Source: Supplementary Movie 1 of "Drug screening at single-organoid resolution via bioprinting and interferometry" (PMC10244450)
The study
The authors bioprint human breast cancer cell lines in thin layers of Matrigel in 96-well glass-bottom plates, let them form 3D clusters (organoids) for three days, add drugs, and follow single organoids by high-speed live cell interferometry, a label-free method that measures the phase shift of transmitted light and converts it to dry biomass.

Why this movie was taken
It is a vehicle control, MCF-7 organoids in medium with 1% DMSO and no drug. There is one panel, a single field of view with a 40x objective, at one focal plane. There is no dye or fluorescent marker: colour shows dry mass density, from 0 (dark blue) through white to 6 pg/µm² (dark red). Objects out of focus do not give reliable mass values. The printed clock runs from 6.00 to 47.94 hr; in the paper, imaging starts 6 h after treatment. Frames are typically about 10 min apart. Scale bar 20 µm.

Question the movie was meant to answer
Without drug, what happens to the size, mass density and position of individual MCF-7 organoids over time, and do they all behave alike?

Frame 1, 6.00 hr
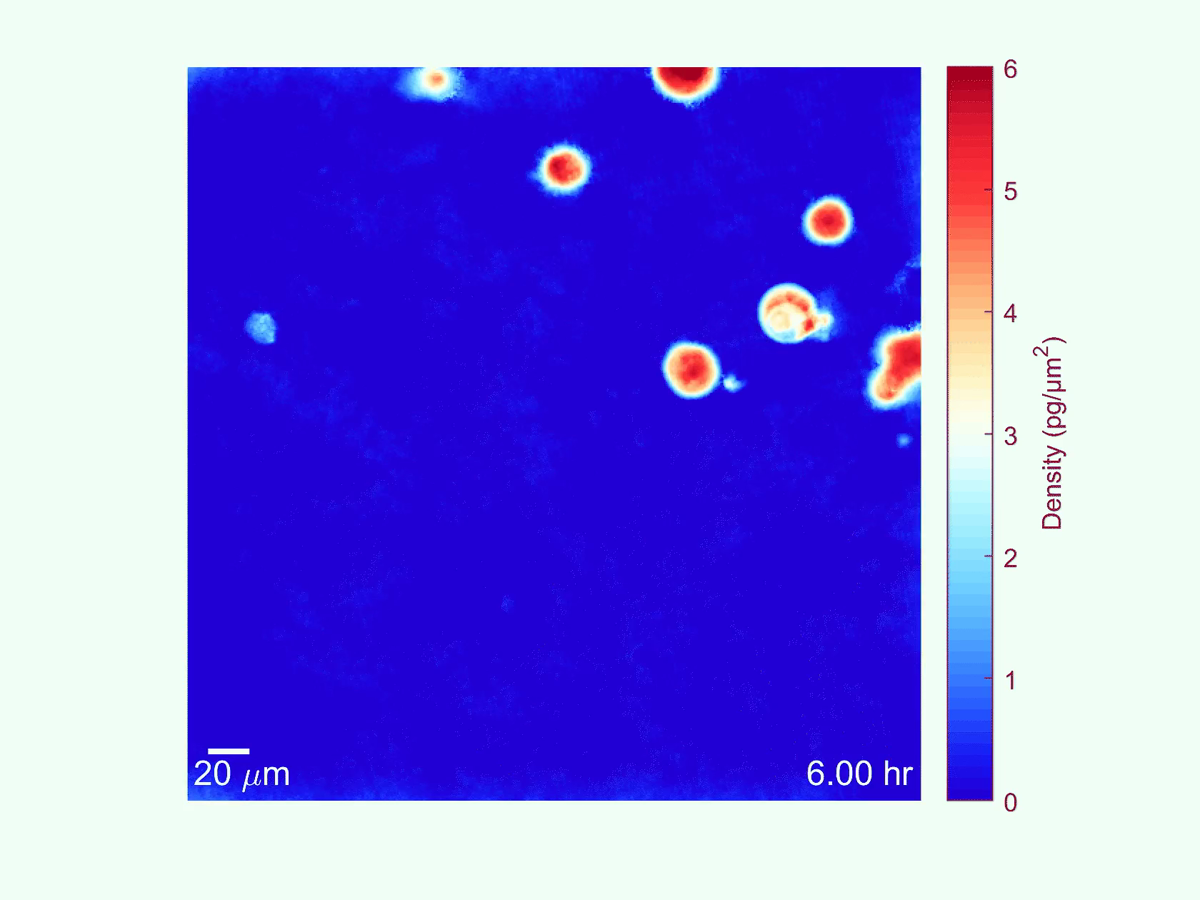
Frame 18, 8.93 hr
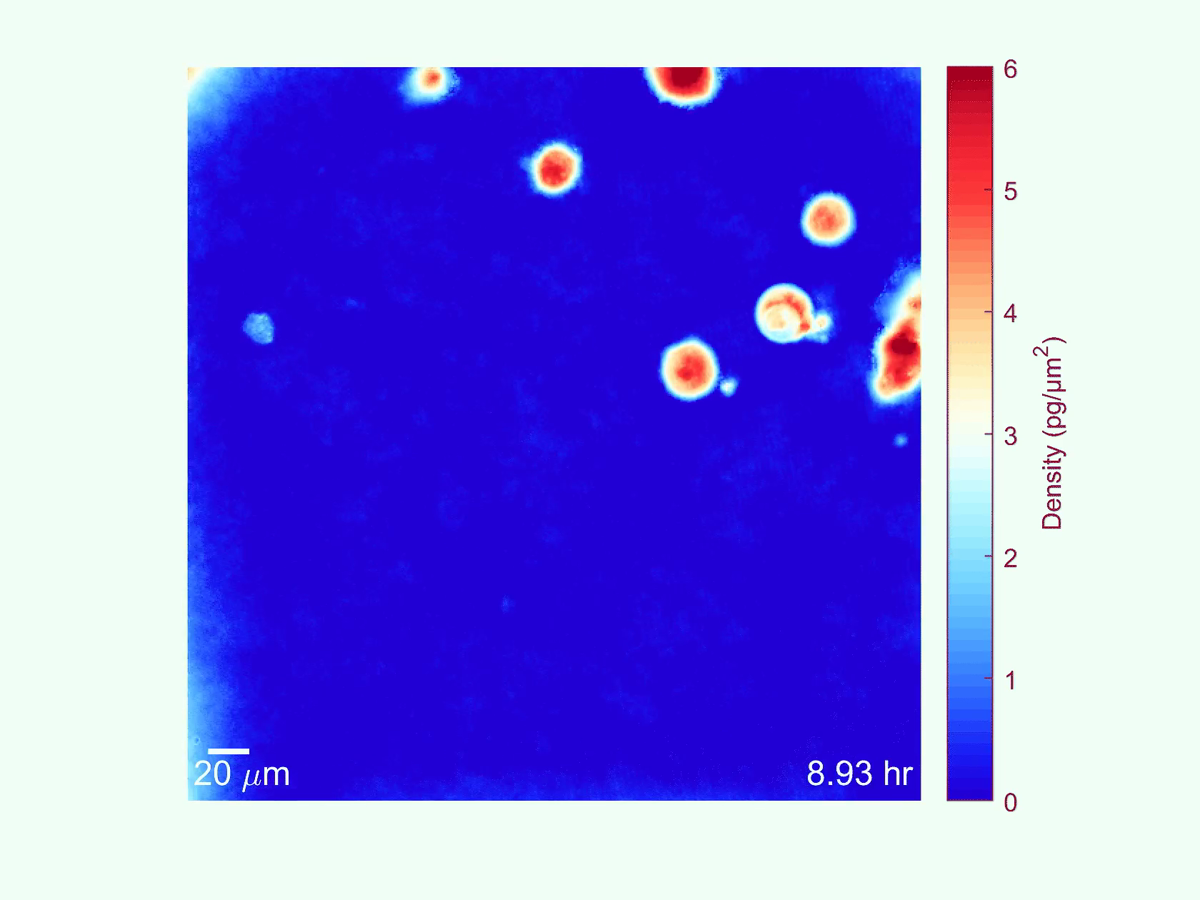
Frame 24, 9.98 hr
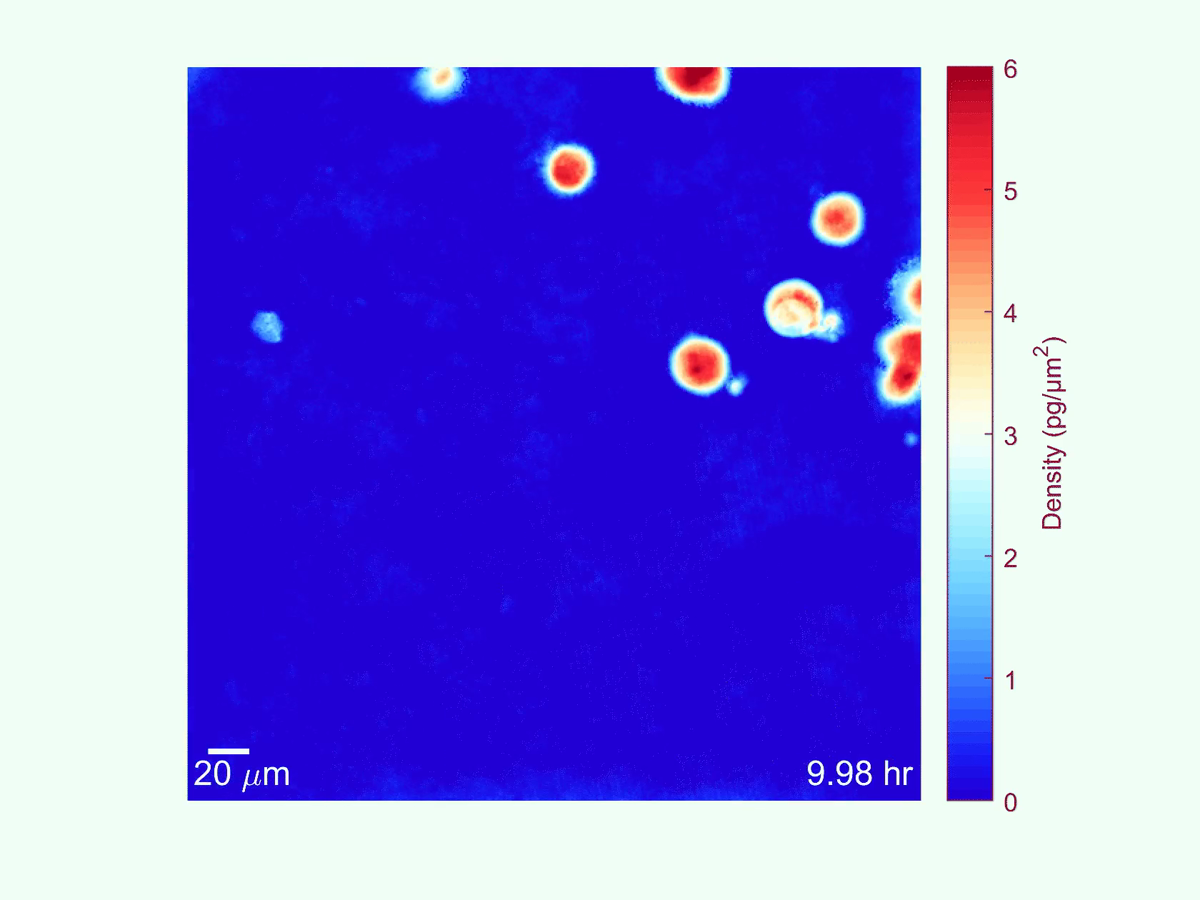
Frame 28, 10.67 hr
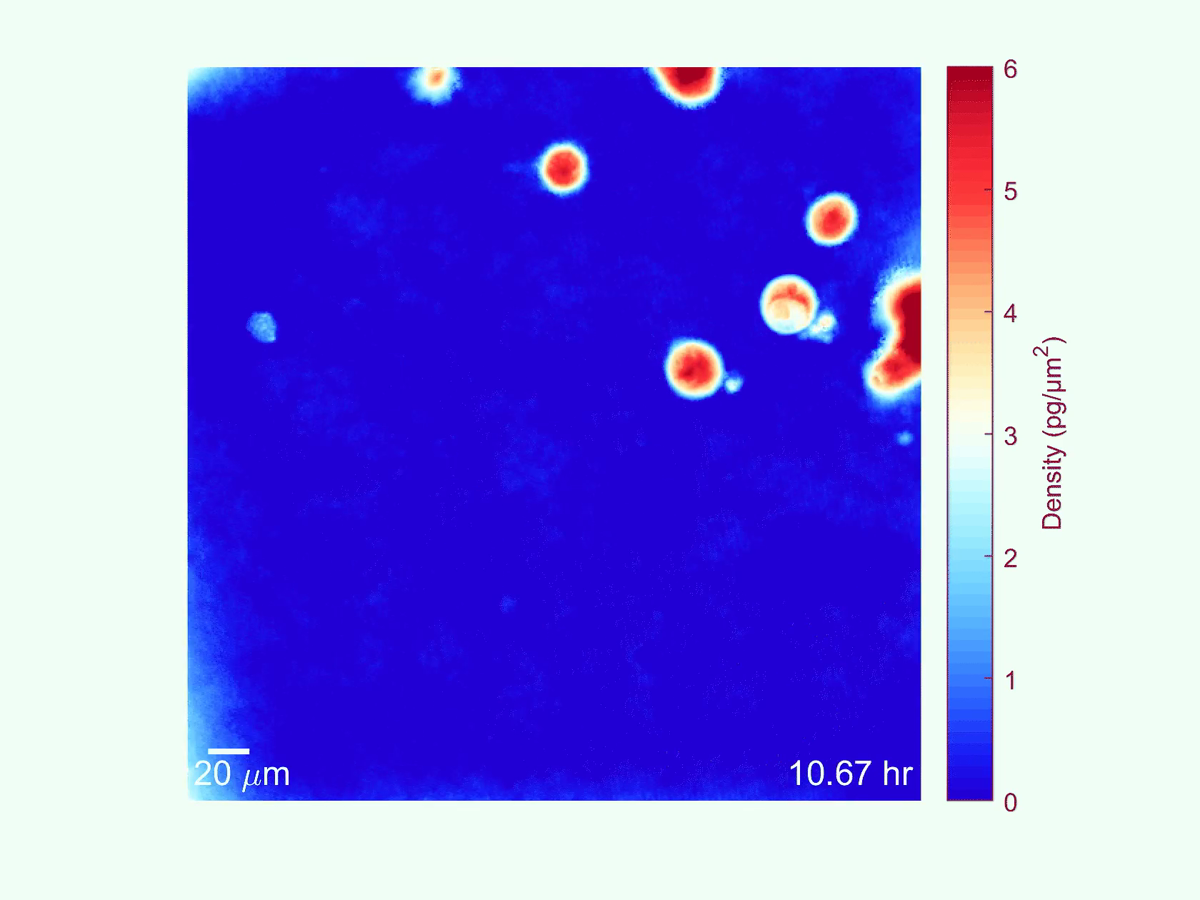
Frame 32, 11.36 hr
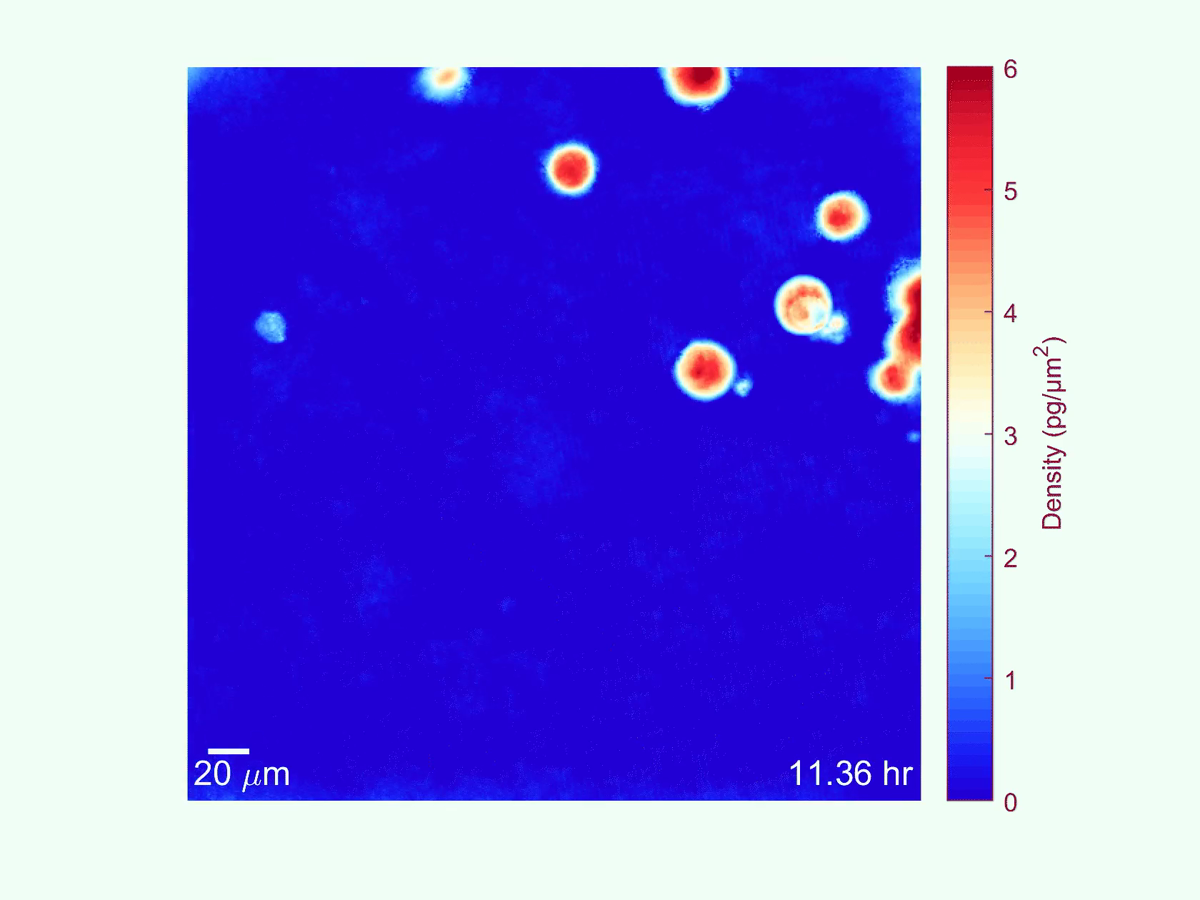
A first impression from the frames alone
A hollow-looking cluster fills inward: contents redistribute at constant mass, then mass rises about 40% with almost no widening. Seen: at 6 h a dense crescent borders a pale interior inside a crisp round outline. By about 15.5 h the centre is denser, while the notes' summed mass is unchanged near 2.1 ng. Mass then climbs to about 3.0 ng while diameter goes only from 27 to 28 µm, and a broad core at or above 6 pg/µm² is present from 41.87 h. Inference: if each organoid is treated as a sphere, mass per volume rises by roughly a quarter here, but falls slightly in the uppermost and rightmost organoids and apparently in the middle one, where the capped scale makes this uncertain. New material therefore seems to go into existing space rather than expand the boundary, as if cells refill a vacuole or fluid space. Established: parental MCF-7 are reported not to form lumens in 3D [PMC3276115], so a hollow stage that closes would be notable. Early focus or tilt could mimic the pale interior.

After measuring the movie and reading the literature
A cancer cell cluster loses its large vacuole
In one of four untreated breast cancer clusters, a large pale round compartment that appears to hold a smaller round body shrinks away over about a day, while the cluster's dry mass first stays nearly flat and then rises with hardly any widening.

What cannot be tested here comes first: there is no membrane, nuclear or lysosome marker, no z-stack and no view of how the structure arose, and it is seen in one of four isolated MCF-7 organoids. The change in the pixels is solid; its identity is inference.

At 6 h this organoid holds a pale, round, sharply bounded compartment about 17 µm across, to one side of a 27 µm sphere, with dense material round it as a crescent. Dividing by the path length through a sphere shows a smaller rounded body inside it. The pale area falls from about 230 µm² at 6-7 h to 25 µm² at 24-26 h and is gone after about 30 h, with small rebounds; the other three organoids show nothing lasting. Part of the early fall arises because the mask drops the inner body, and a looser threshold gives a slower decline.

Mass is flat until about 15.5 h (-0.001±0.004 ng/h), then rises at about 0.022 ng/h to 2.95 ng. This flatness depends on the boundary: small fixed circles give up to +0.0105±0.0031 ng/h, and the attached debris gains about 0.09 ng meanwhile. 'Nearly flat' is the safe wording. Diameter ends at 28.1 µm, so mass per sphere volume rises by about a quarter, up to its neighbours' level. Edge sharpness is steady, against focus. The pale zone is eccentric and turns by roughly 80° at 10-12 h, so some 'inward filling' is rotation.

The picture resembles a cell inside a cell more than a closing lumen. A round body in a halo with a crescent host is the described form of entosis, MCF-7 does it, and vacuole shrinkage with return of cargo is known. The paper's own histology of printed MCF-7 shows such a figure, without comment in the legend, and Fig. 3e has another pale organoid that fills by 48 h at nearly constant mass. Against this, MCF-7 entosis is said to need matrix deprivation, slow starts are common in this line, and an emptying fluid vacuole would also leave dry mass unchanged. I put cell-in-cell at about 50%.

In BT-474, the one object enlarged shows no sharp compartment by eye. Vacuole digestion is known biology; only the dry-mass time course, from one candidate, was not found in print. Raw phase data for the 921 vehicle MCF-7 tracks, with markers and z-stacks, would decide it.

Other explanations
1. Intracellular lumen or fluid vacuole that empties or collapses, 24%. For: loss of water leaves dry mass flat and fits the small early fall in diameter. Against: a persistent round inner body, though secreted material could look so.
2. Small multicellular lumen with a shed dead cell, later closed, 12%. For: cell number is unknown. Against: off-centre, near the rim; untransfected MCF-7 reported to form no lumen (PMC3276115).
3. A low-density swollen cell, or a pale nucleus with nucleolus, beside denser cells, 8%. For: same disc-with-dot look in one projection. Against: the disc shrinks from about 17 µm to nothing while column density rises modestly.
4. Focus, tilt or rotation alone, 6%. For: rotation is real at 10-12 h, and a pale zone turned under dense material could partly hide. Against: constant edge sharpness; area falls before and after the turn and not in the 3 neighbours.
5. Uptake of the attached debris as the source of later mass: not supported; debris runs 0.19, up to 0.29, back to 0.21 ng. The later fall of about 0.08 ng is small beside the 0.75 ng gain.

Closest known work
Nearest: PMC7822940 (opened). Same: inner cells die and are cleared in vacuoles in lines including MCF7; it cites mTORC1-dependent cargo redistribution and PIKfyve-dependent vacuole shrinkage and nutrient recovery. Differs: fluorescence, vacuolar pH, no dry mass. What is left as new is only the dry-mass and size time course of one candidate in 3D.
PMC10907354 (opened): review; crescent outer nucleus, large vacuole, stages of inner cell shrinkage, MCF7 fates over 20 h. No mass.
PMC12524069 (opened): 5.4±1.8% entotic control MCF7 cells; matrix-deprived entosis; fixed slides.
PMC3276115 (opened): parental MCF7 form no lumen in 3D; bears on the lumen rival.
PMC11174527 (not opened, abstract start only): label-free holographic tomography of cell death. Searches for phase imaging of entosis gave no direct match.

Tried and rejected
First segmentation toggled the debris in and out, giving false jumps; replaced by a circle fit. One run printed nothing and one failed on array shape. 'Missing volume' as vacuole volume is not independent evidence: at constant mass it follows from the diameter and the assumed host density. Left-half mass shows movement of material, not growth. Saturation does not affect the flat phase (0% capped before about 36 h).

